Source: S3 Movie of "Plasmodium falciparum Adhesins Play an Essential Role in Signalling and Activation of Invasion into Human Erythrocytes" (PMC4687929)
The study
The authors alter the cytoplasmic tail of PfRh4, a merozoite surface-binding protein whose red cell receptor is CR1, and test the parasites with kinase assays, growth assays and live imaging.

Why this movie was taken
It belongs to a live-imaging set comparing parasite lines with different PfRh4 tails. This line, Rh4-175 tail (W2mef background), carries PfRh4 with its tail replaced by that of another adhesin, EBA-175. The human red cells were treated with neuraminidase, which blocks parasite ligands that bind sialic acid-containing receptors; PfRh4 binding to CR1 is not affected. Merozoites are followed around the time an infected cell (schizont) ruptures. One greyscale panel with no fluorescent marker described; settled monolayer at 37°C. Recorded at 4 frames per second according to the methods; the printed clock runs from -1.00 to 89.75 s, but the file has 292 frames, so some intervals may be longer. The clock's zero is not defined. No scale bar.

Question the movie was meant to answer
How do merozoites of this line interact with the treated red cells they contact, and what becomes of each contact?

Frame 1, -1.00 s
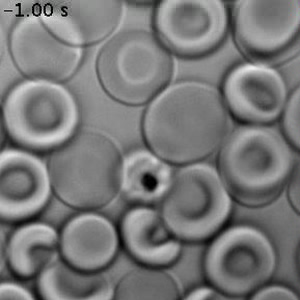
A mature *Plasmodium falciparum* schizont sits among uninfected human red cells, apparently still intact and close to releasing its merozoites. Its compact, lobed body is probably merozoites packed around the residual body, where the parasite has crystallised haem from digested haemoglobin into haemozoin, the dense black spot. No free merozoite can be made out yet.

In work on this parasite, egress takes about a second once the membranes give way. A merozoite then has only minutes to invade: it attaches, often deforms the red cell, reorients its apex, forms a tight junction and drives itself in with its actin-myosin motor, after which the host cell commonly crenates. EBA and PfRh adhesins act before the junction forms. Here neuraminidase has removed sialic acid, disabling ligands such as EBA-175 that bind it on glycophorins, so entry should lean on PfRh4 binding CR1. The experiment asks whether PfRh4 still supports invasion when its ectodomain is joined to the EBA-175 tail.

Several potential hosts touch or nearly touch the schizont, including a dimpled cell and a cup-shaped one. Neighbours range from biconcave discs to pale, flat discs, perhaps ghosts that have lost haemoglobin; these shapes precede any visible merozoite contact, so they are the baseline for judging later deformation.

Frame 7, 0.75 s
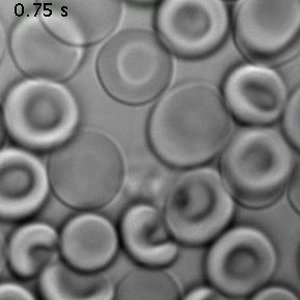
The schizont has ruptured, releasing its contents in one abrupt step. Its lobes loosened and the haemozoin edged toward the dimpled neighbour by -0.25 s; by 0.25 s the compact body was gone, so the clock's zero probably marks egress. In other work, parasite proteases, including SUB1, prepare the vacuole and red cell membranes to fail, and stored pressure and membrane curling then scatter the merozoites.

Two or so faint bright bodies remain at the rupture site, probably merozoites out of focus; others have likely been thrown above or below the focal plane, so they cannot be counted. The haemozoin now appears as a blurred dark patch overlapping the dimpled cell, most likely the residual body carried over or under it. Its pigment rules it out as an invading merozoite.

The large pale neighbour shifts away slightly and its rim darkens, consistent with being pushed or tilted by the burst. No red cell yet shows clear merozoite attachment or local wrapping, so the test of PfRh4 is only beginning.

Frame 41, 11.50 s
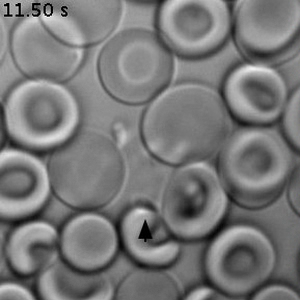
Merozoites have moved from dispersal to their first contacts with potential hosts, and these begin within seconds. A bright body, probably a merozoite, lies against the flat pale cell's rim from about 2.75 s, then comes away again by about 5.25 s. By 6 s another sits farther round the same rim and stays there as an elongated pair or clump. Others lie against the edge of the large pale neighbour nearest the rupture site.

The cup-shaped cell now has a contact marked by the authors' arrow from 10.25 s: a small body nears its upper margin at about 9.5 s, and by 11.50 s that margin is brighter with a darker cap, suggesting attachment and perhaps slight local indentation.

The dimpled cell narrows from round to oval between 9.5 and 11.50 s as bright bodies appear over its dimple. Adhering merozoites may be deforming it, but tilting is also possible. The haemozoin shifts across this cell and back, supporting a loose residual body over or under it.

Early attachment is weak evidence about PfRh4, since other merozoite surface proteins can mediate it; no entry is visible.

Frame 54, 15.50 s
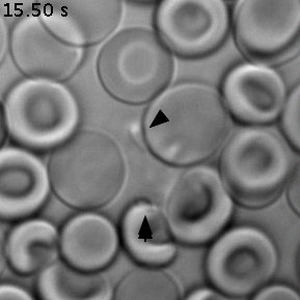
Merozoites are still sampling host surfaces, and one early contact has proved reversible. The bright pair beside the flat pale cell leaves that rim from about 12.75 s, tightens into a compact body and crosses a micron or two to the left margin of the large pale neighbour. Brownian drift could carry it that far. It blurs briefly at 14.75 s, and the authors mark this new contact at 15.50 s. So the earlier contact was a weak hold at best, as expected before high-affinity adhesins engage.

The cup-shaped cell keeps its dark cap, with a small bright body now at its upper margin near the dimpled cell. Its outline is little changed, so any deformation is slight.

The dimpled cell rounds up again by 13.25 s as the bright bodies over it fade, leaving a crescent-shaped dimple. Its narrowing was therefore transient, either merozoite-induced bending that relaxed or tilting. Bright patches on the large pale cell come and go, probably with focus. No entry is visible, and PfRh4's contribution remains unresolved.

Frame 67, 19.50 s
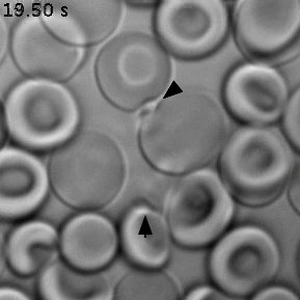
The host membranes now bend where merozoites touch them, the first convincing deformation. The parasite, perhaps a pair, elongates beside the large pale cell, nearly fades from focus at 16.75 s, then appears farther along that margin at 17.75 s as a small dark body with a bright one behind it. It reaches the rim of the target-shaped neighbour at about 18.25 s, and by 18.50 s that rim kinks inward. By 19.50 s the rim holds a shallow notch and the large cell's facing edge is flattened beneath bright bodies, which may be merozoites, membrane folds or both. Sliding, rolling or gliding could have carried the parasite there.

In other work, blocking EBA/PfRh binding, or the parasite's actin, removes most strong deformation (PMC4344246). With sialic acid removed, PfRh4 binding CR1 is a candidate, but other ligands remain. The large cell also shifts by nearly a micron while the target-shaped cell hardly moves, so being pressed together may contribute.

The cup-shaped cell loses its open notch and becomes oval, through contact-induced bending or tilting. A bright body or membrane fold appears between it and the dimpled cell. No entry is visible.

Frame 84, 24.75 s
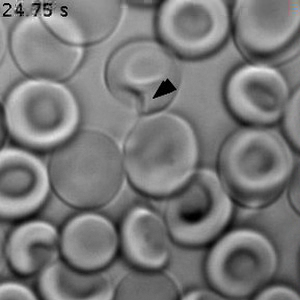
The merozoite contact between the two pale cells has escalated into strong host deformation. The large pale cell moves about 3 µm toward the flat pale cell and narrows while keeping its length, as its rim brightens, mostly by 22 s. Tilting or bending explains this better than rounding up, and a pull from the shared contact could have helped. The notch in the target-shaped cell is deepening by 22.00 s, and between 23 and 24 s that cell folds sharply inward where the two meet, the notch becoming a deep groove that squashes its central ring. Such fast, local bending fits an apical grip pulled by the parasite's actin-myosin motor, probably through PfRh4-CR1, though other ligands remain possible. A pale body of about merozoite size sits in the groove, but its edges cannot be told cleanly from folded membrane, and entry is not shown.

On the cup-shaped cell the dark cap thins by 23-24 s, the authors' arrow disappears and the dimple reopens. That could be detachment without invasion or only tilt, since no parasite is seen leaving.

The haemozoin sharpens to black within the dimpled cell's outline, consistent with the loose residual body moving into focus. Bright spots travel across the large cell from beside the contact until about 23 s, so one of a merozoite pair may have slid over or under it, though folds are possible.

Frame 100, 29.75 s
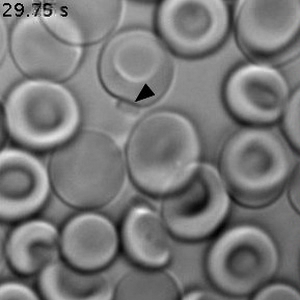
The target-shaped red cell passes through peak deformation and then recovers, while the merozoite that was probably in its fold ends up outside it. By 25.75 s the groove has become folds across the cell, with a pale elongated body standing in the fold, and at 26.50 s the cell is buckled like a half-closed cup. From 26.75 s an oval body about 1.5 µm long is outlined within the folded flap. As the cell unfolds over about 3 s, this body shifts to the rim facing the flat pale cell, where a dark spot shows from about 28 s. By 29.75 s it lies lengthwise just outside the membrane, about 2 µm long. The simplest reading is one merozoite carried outward by the relaxing membrane, still held, without entering.

The central ring is restored by 29.00 s, while the host's tip still touches the large pale cell, so recovery did not wait for the hosts to separate. The bending force eased and the elastic spectrin skeleton sprang back, so the membrane was not lastingly damaged. In other work, such recovery precedes junction formation and entry, but failed contacts relax too.

The large pale cell barely changes meanwhile, so compression between the hosts is a weaker explanation for the folding. The dark cap on the cup-shaped cell strengthens again, so a parasite may still lie there.

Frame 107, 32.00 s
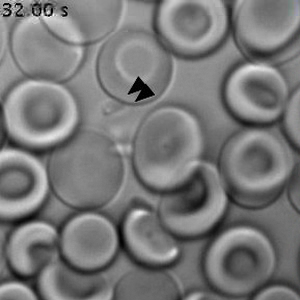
The contact on the target-shaped cell loosens rather than progressing to entry. The merozoite outside its rim moves about a micron outward, and by 32.00 s its visible end lies clear of the membrane, though a faint streak still runs back toward the cell. It may be detaching, or pivoting on a narrow hold, and the authors' arrowhead follows it. The host stays smooth and nearly round, so whatever grip bent it is no longer exerting visible force.

A different bright body, probably one or two merozoites, sharpens at the flat pale cell's rim by 30.75 s, then stretches toward the large pale cell. That cell narrows and shifts slightly away, perhaps pushed or tilted; a central spot appearing in it cannot be assigned to an invader.

The cup-shaped cell keeps its dark cap while its cup opens and lengthens, consistent with tilting. No entry is visible.

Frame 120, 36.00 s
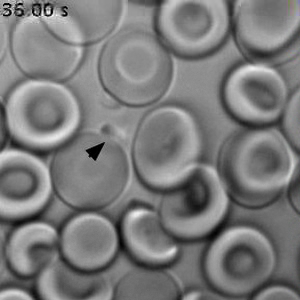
Two merozoite contacts continue, but neither progresses to visible entry. By 32.75 s a compact body, probably the merozoite, lies against the target-shaped cell's rim again, so its outward shift at 32.00 s was not lasting detachment. It then fades, probably out of focus, while that rim flattens slightly by 35.50 s. A weak hold could do this, but the strong folding does not return, and the authors' arrowhead is gone by 36.00 s.

From 32.75 s a second arrowhead follows a different merozoite, perhaps one of a pair, which travels about 3 µm around the flat pale cell's margin in just over 3 s. Motor-driven gliding or rolling on reversible adhesions could explain this, as could drift. The host stays round, so there is no sign of a forceful apical grip; if it is a ghost, its response may be atypical.

The large pale cell's central spot comes and goes, favouring focus or tilt over an invader. On the far side, a stacked red cell shifts and develops a pointed edge, but no merozoite is resolved there.

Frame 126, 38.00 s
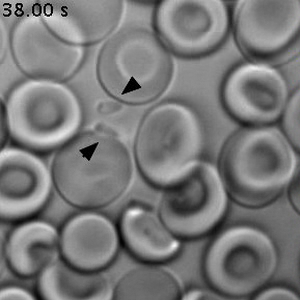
The merozoite on the flat pale cell keeps its hold and now lies more nearly along the membrane, while that host shows a possible first response. The parasite changes from a compact dark spot into an elongated body against the rim, creeping less than a micron farther round. Faint streaks appear across the host by 36.50 s and persist. They could be shallow wrinkles from a weak pull on its membrane and skeleton, although tilt or focus could also produce them, and the outline stays round.

The body beside the target-shaped cell returns to focus and is marked again from 36.50 s, so it had faded rather than left. By 38.00 s it is a teardrop about 2 µm long, tapering toward the rim but mostly clear of it. A merozoite held by a narrow attachment would fit, though no tether is resolved. The host remains smooth, so strong pulling has not resumed.

The cup-shaped cell narrows to a half-moon, probably by tilting or bending. No entry is visible.

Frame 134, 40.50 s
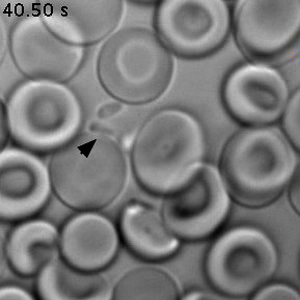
The merozoite on the flat pale cell is holding on without pulling its host inward. The faint streaks across that cell fade by about 39 s. The cell shifts a fraction of a micron and narrows slightly, while the elongated parasite moves with it and seems to lift at one end, with a streak still running to the rim. Moving together supports a tether, though shared drift is possible. The loss of the streaks favours tilt or a brief, weak pull over progressive wrapping.

The body beside the target-shaped cell swings so that its long axis points more directly at the rim, its near end now almost touching. Pivoting on a narrow attachment, perhaps apical, would explain this, but the host stays smooth and round.

A bright body appears between the flat and large pale cells by 40.25 s, possibly another merozoite coming into focus. The large cell slides about 0.7 µm toward the dimpled cell and broadens, so it is probably tilting or being displaced. No entry is visible.

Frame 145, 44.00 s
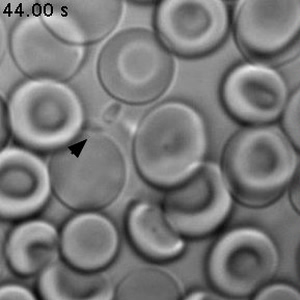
Both marked merozoites keep weak, mobile contacts, and neither builds up to invasion. The one on the flat pale cell moves about a micron around the rim toward the neighbouring biconcave cell, mostly before 42.75 s. It fades as it goes and is now a faint streak between the two hosts, so it is probably tilting out of focus. Rolling, gliding or drift on reversible bonds could move it this way. Its host stays round, and a firm apical grip would be expected to hold the parasite in one place.

The body beside the target-shaped cell swings more upright after 42.75 s, with its near end still close to the rim. This supports a narrow, flexible attachment, though the smooth host shows no pull.

The bright body between the flat and large pale cells stretches along the gap, then gathers near the large cell without indenting it.

In the dimpled cell, the darkest patch fades after 42.75 s. Some of what I called haemozoin may therefore be shading from the dimple.

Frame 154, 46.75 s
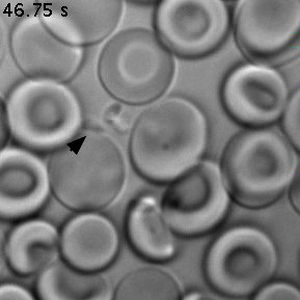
A merozoite abandons the large pale cell, another contact that proves reversible. The bright body at that cell's margin stretches away by 44.50 s, crosses about 1.5 µm and by 45.75 s lies against the teardrop-shaped body beside the target-shaped cell. The two, probably a pair of merozoites, stay clumped. They may simply stick to each other, so this is not new host binding. The target-shaped cell remains smooth, while the large pale cell broadens and shifts slightly, probably by tilting.

The cup-shaped cell gains a brighter tip near the dimpled cell by 45.25 s, with a small dark band beneath it by the end. A merozoite pressing there could cause this, but a membrane fold as the cell tilts more upright is as likely.

A compact black patch returns inside the dimpled cell from 45.75 s, restoring the haemozoin reading over shading. It fits a loose residual body moving through focus.

The marked merozoite on the flat pale cell stays a faint streak, and no entry is visible.

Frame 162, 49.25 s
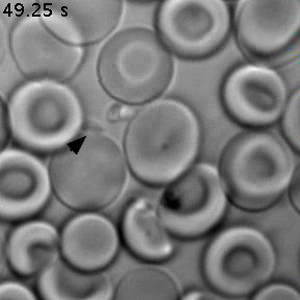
The clumped merozoites beside the target-shaped cell reorient together without engaging a host. Between 47.00 and 47.75 s the loose pair pulls into a compact body and swings from standing across the gap to lying along the target-shaped cell's rim, with its brighter member toward the large pale cell. They probably stick to each other and pivot on a weak contact or tumble freely; both hosts stay smooth, so neither shows a forceful apical grip.

The large pale cell slides about half a micron toward the flat pale cell and narrows, probably by tilting. Its central dark dot hardly follows, which argues against a parasite inside.

The cup-shaped cell's bright tip dims from about 48 s and resolves into a small bright-and-dark notch. A pressing merozoite or a fold remains possible. Beside it, the haemozoin sharpens into a black cluster at the dimpled cell's edge, further supporting a loose residual body.

The marked merozoite remains a faint streak, and no entry is visible.

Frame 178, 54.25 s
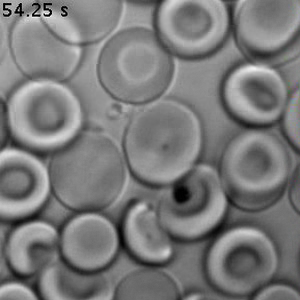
The merozoites keep their weak contacts while the residual body compacts and moves, so the clearest change here is leftover parasite material rather than invasion. The haemozoin stays a ragged cluster at the dimpled cell's edge until about 52.75 s, then by 53.25 s becomes a compact, round black spot about a micron farther in. A loose residual body turning or coming into focus over or under the cell would explain this. The dimple tightens around it into a narrower crescent, probably because the host tilts or bends.

Beside the target-shaped cell, the merozoite clump stays in place, but its brighter member dims by 54.25 s, probably through focus or rotation. The arrowhead on the flat pale cell is gone by 50.25 s, yet the faint streak remains, so detachment is not shown. Both hosts stay smooth.

The cup-shaped cell keeps its small bright-and-dark notch throughout. This persistence makes a lodged merozoite somewhat more plausible, though a fold remains possible. No entry is visible.

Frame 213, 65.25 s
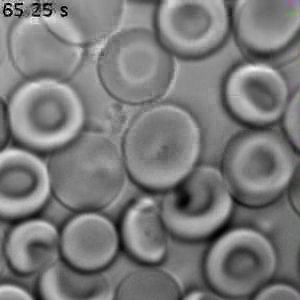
The residual body is moving back and forth rather than settling, which is how loose parasite waste should behave. Its haemozoin crosses the dimple by about 1.5-2 µm by 56.00 s, becomes ragged and then elongated by 59.50 s, and returns to the side near the cup-shaped cell by 63.25 s. Brownian drift and tumbling over or under the dimpled host probably explain this; an invading merozoite would not carry such pigment.

The merozoite clump beside the target-shaped cell loosens into two bodies by 56.00 s, and from 61.50 s there may be three. They stay within a few microns of each other and the neighbouring hosts remain smooth, so their bonds look weak and no forceful apical grip returns.

More free merozoites probably come into view. A bright body appears at the target-shaped cell's far rim from about 59 s without bending it, another drifts in the open space beyond the cup-shaped cell, and bright patches lie over the flat and large pale cells from 59.50 s; image blockiness limits these readings. The cup-shaped cell's notch becomes a bright tip above a dark band by 63.25 s, consistent with a pressing merozoite or a fold. No entry is visible.

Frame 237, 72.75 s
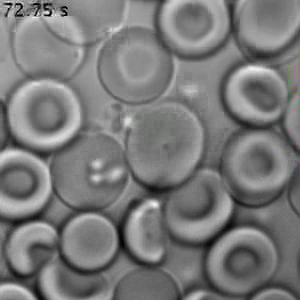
Free merozoites now gather over the flat pale cell without gripping it firmly. The vague patches there sharpen into two bright bodies by 66.50 s, which supports reading them as merozoites. They swing from side by side to one above the other by 71.50 s, and three or four are present by 72.75 s, probably as others settle or drift into focus. Such rearrangement within seconds argues against junctions or parasites inside the host, and its outline stays round. Loose adhesion to the surface or to each other is likelier.

Another probable merozoite appears over the large pale cell by 69.00 s. It slides to the rim near the clump between about 70.5 and 71.50 s, most likely moving off that host. No local wrapping follows.

The residual body leaves the dimpled cell. Its haemozoin reaches that cell's margin by 66.50 s, lies as a blurred dark mass in the gap between the dimpled, cup-shaped and large pale cells at about 70 s, and by 72.75 s darkens the large pale cell's edge facing that gap. This slow wandering from host to host fits loose waste. The cup-shaped cell loses its dark band and regains a dark cap, still ambiguous between contact and tilt. No entry is visible.

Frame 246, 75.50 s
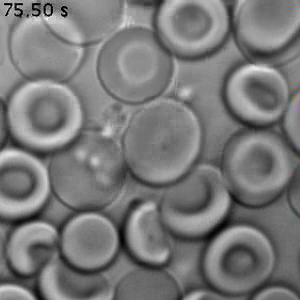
Several merozoites are on the move at once, and the loosely held group over the flat pale cell is opening up. Its three or four bright bodies line up into a slanting chain by 74.00 s. They then spread and blur, leaving two distinct bodies and a fainter one. Weak, reversible bonds would allow this, whereas a tight junction should fix a parasite in place; this host stays round.

The bright body at the large pale cell's rim moves among the darker clump by 73.50 s, fades, and a bright body appears near the flat pale cell's margin by 75.25 s. This is probably the same merozoite changing neighbours, though the brief fading leaves its identity uncertain.

On the large pale cell's far side, a blurred body sharpens and lies near the rim, probably another merozoite settling, without indenting it. The dark mass along that cell's edge thins beside the cup-shaped cell and shifts toward the flat pale cell, most likely the residual body still drifting. The dimpled and cup-shaped cells also shift or reshape, so tilting and jostling explain these changes better than wrapping. No entry is visible.

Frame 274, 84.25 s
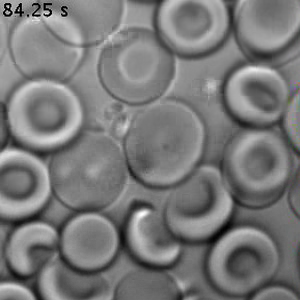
The loosely held merozoites are dispersing from the flat pale cell, strengthening the case that none had formed a junction. Their chain reduces to two bright bodies by 79.75 s, which shift apart and fade to diffuse patches by 84.25 s, so they are probably drifting up or out of focus. The host stays round.

Others change place. The one near the large pale cell's far rim lifts away from about 77 s, passes near the target-shaped cell, and between about 80 and 81.50 s crosses about 2 µm toward the next oval cell, too mobile for a firm grip. The one by the flat cell's margin joins the clump, then by 81.50 s lies elongated along the large pale cell's near edge without indenting it. A blurred bright body, probably another merozoite, also passes over or under the biconcave cell beyond the dimpled one, whose outline does not change.

The cup-shaped cell changes most: its tip brightens under an arching dark cap by 78.25 s and its flat face hollows into a crescent. A merozoite pressing at the tip could contribute, but the whole-cell change favours tilting or bending. The residual body probably lies between the large and flat pale cells at about 78 s, then under the large cell's edge as a blurred dark patch by 84.25 s. No entry is visible.

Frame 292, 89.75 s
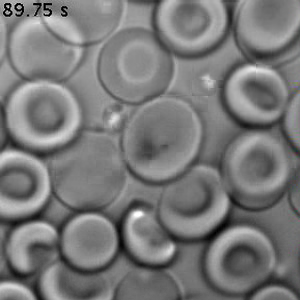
The movie ends about 90 s after probable egress with merozoites still free or loosely clumped and no invasion seen. The last two bodies over the flat pale cell vanish by 85.25 s, leaving it smooth and round, so they probably drifted out of focus. The merozoite along the large pale cell's edge fades, and a compact bright body, perhaps the same one, sits in the clump from 88.00 s, clear of that rim. The merozoite near the oval cell sharpens but leaves that host unchanged, and another emerges beside the biconcave cell's rim by 89 s.

The dark patch moves about 1.7 µm inward across the large pale cell's outline and deepens by 89.75 s, most likely the residual body drifting over or under it. The cup-shaped cell keeps its bright tip and dark cap, still ambiguous.

Only the target-shaped cell showed strong, local deformation, and it recovered without later crenation. In other work, contact to entry averages 9-13 s, entry 10-11 s, and crenation follows 31-38 s later (PMC4344246), so a typical invasion from the contact at about 18 s would have fitted in this film. Failure with the swapped PfRh4 tail would fit, but one short movie cannot establish it: merozoites left the focal plane, might invade later, and there is no control line here.

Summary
Merozoites invade by first holding a red cell weakly, then gripping it apically, forming a tight junction and driving in with an actin-myosin motor. Neuraminidase should make this line lean on PfRh4 binding CR1. The schizont ruptured between -0.25 and 0.25 s, probably scattering merozoites, many out of focus. The first contact, on the flat pale cell, began at about 2.75 s and was released by about 5.25 s; a second there was released from 12.75 s.

The strongest response came next: the target-shaped cell's rim kinked as a merozoite reached it at about 18.25-18.50 s, was deeply grooved by 24.75 s and buckled at 26.50 s, then sprang back by about 29 s. A merozoite-sized body was visible in the fold and ended lying outside the rim by 29.75 s, so a parasite was probably pulling on this host and did not enter.

From about 30 s, merozoites moved around rims, pivoted, clumped and changed neighbours while their hosts stayed smooth. The haemozoin, probably in a loose residual body, wandered over or under the dimpled cell, moved into the gap beside it by about 70 s and most likely ended over or under the large pale cell. At 89.75 s, visible merozoites remained outside the red cells and no entry had been seen.

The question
The movie answers partly. Merozoites of this line touch treated red cells, and one contact coincides with strong, local host bending (18.50-26.50 s). That host recovers by about 29 s, and the merozoite beside it later pivots on a weak contact, then clumps with others (40.50, 54.25 s). Contacts with the flat and large pale cells cause little or no convincing local wrapping and mostly end in movement or loss from focus. The cup-shaped cell's contact stays ambiguous. I saw no entry or later crenation by 89.75 s, although average published timings (PMC4344246) would have let the contact at 18 s reach crenation by then. In the companion wild-type-tail movie, a contacted host holds oval bodies within its outline at about 40-48 s and shrinks to a small sphere by about 55 s, consistent with entry, so such an outcome can show on this time scale. Failure after attachment fits, but one short film per line, with merozoites lost from focus, cannot assign it to the PfRh4 tail.

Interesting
1. The target-shaped cell bends deeply and recovers without visible entry (24.75-29 s). The parasite's pull may be separable from the signal that commits it to a junction. I am confident of the bending, moderately of its cause. In other work, cytochalasin D leaves most contacts weak or without deformation (PMC4344246); using it here with CR1 blockade and calcium imaging, alongside the wild-type tail, would test motor, receptor and signalling.

2. Merozoites clump and exchange partners (45.75-54.25 s, 72.75-84.25 s). Sticking to each other could occupy their surfaces and reduce productive host contacts, or could follow failed attachment. I am moderately sure of clumping, unsure of its effect. Membrane-labelled merozoites tracked in three dimensions, with optical tweezers to measure bond strength, would tell.

3. The only strongly folded host is pale, and the large pale cell keeps a brighter rim after about 22 s. Low haemoglobin could soften a host; the rim more likely reflects tilt, or else swelling. I have low confidence. Haemoglobin absorption imaging and volume measurement, compared with deformation by host type, would test this.

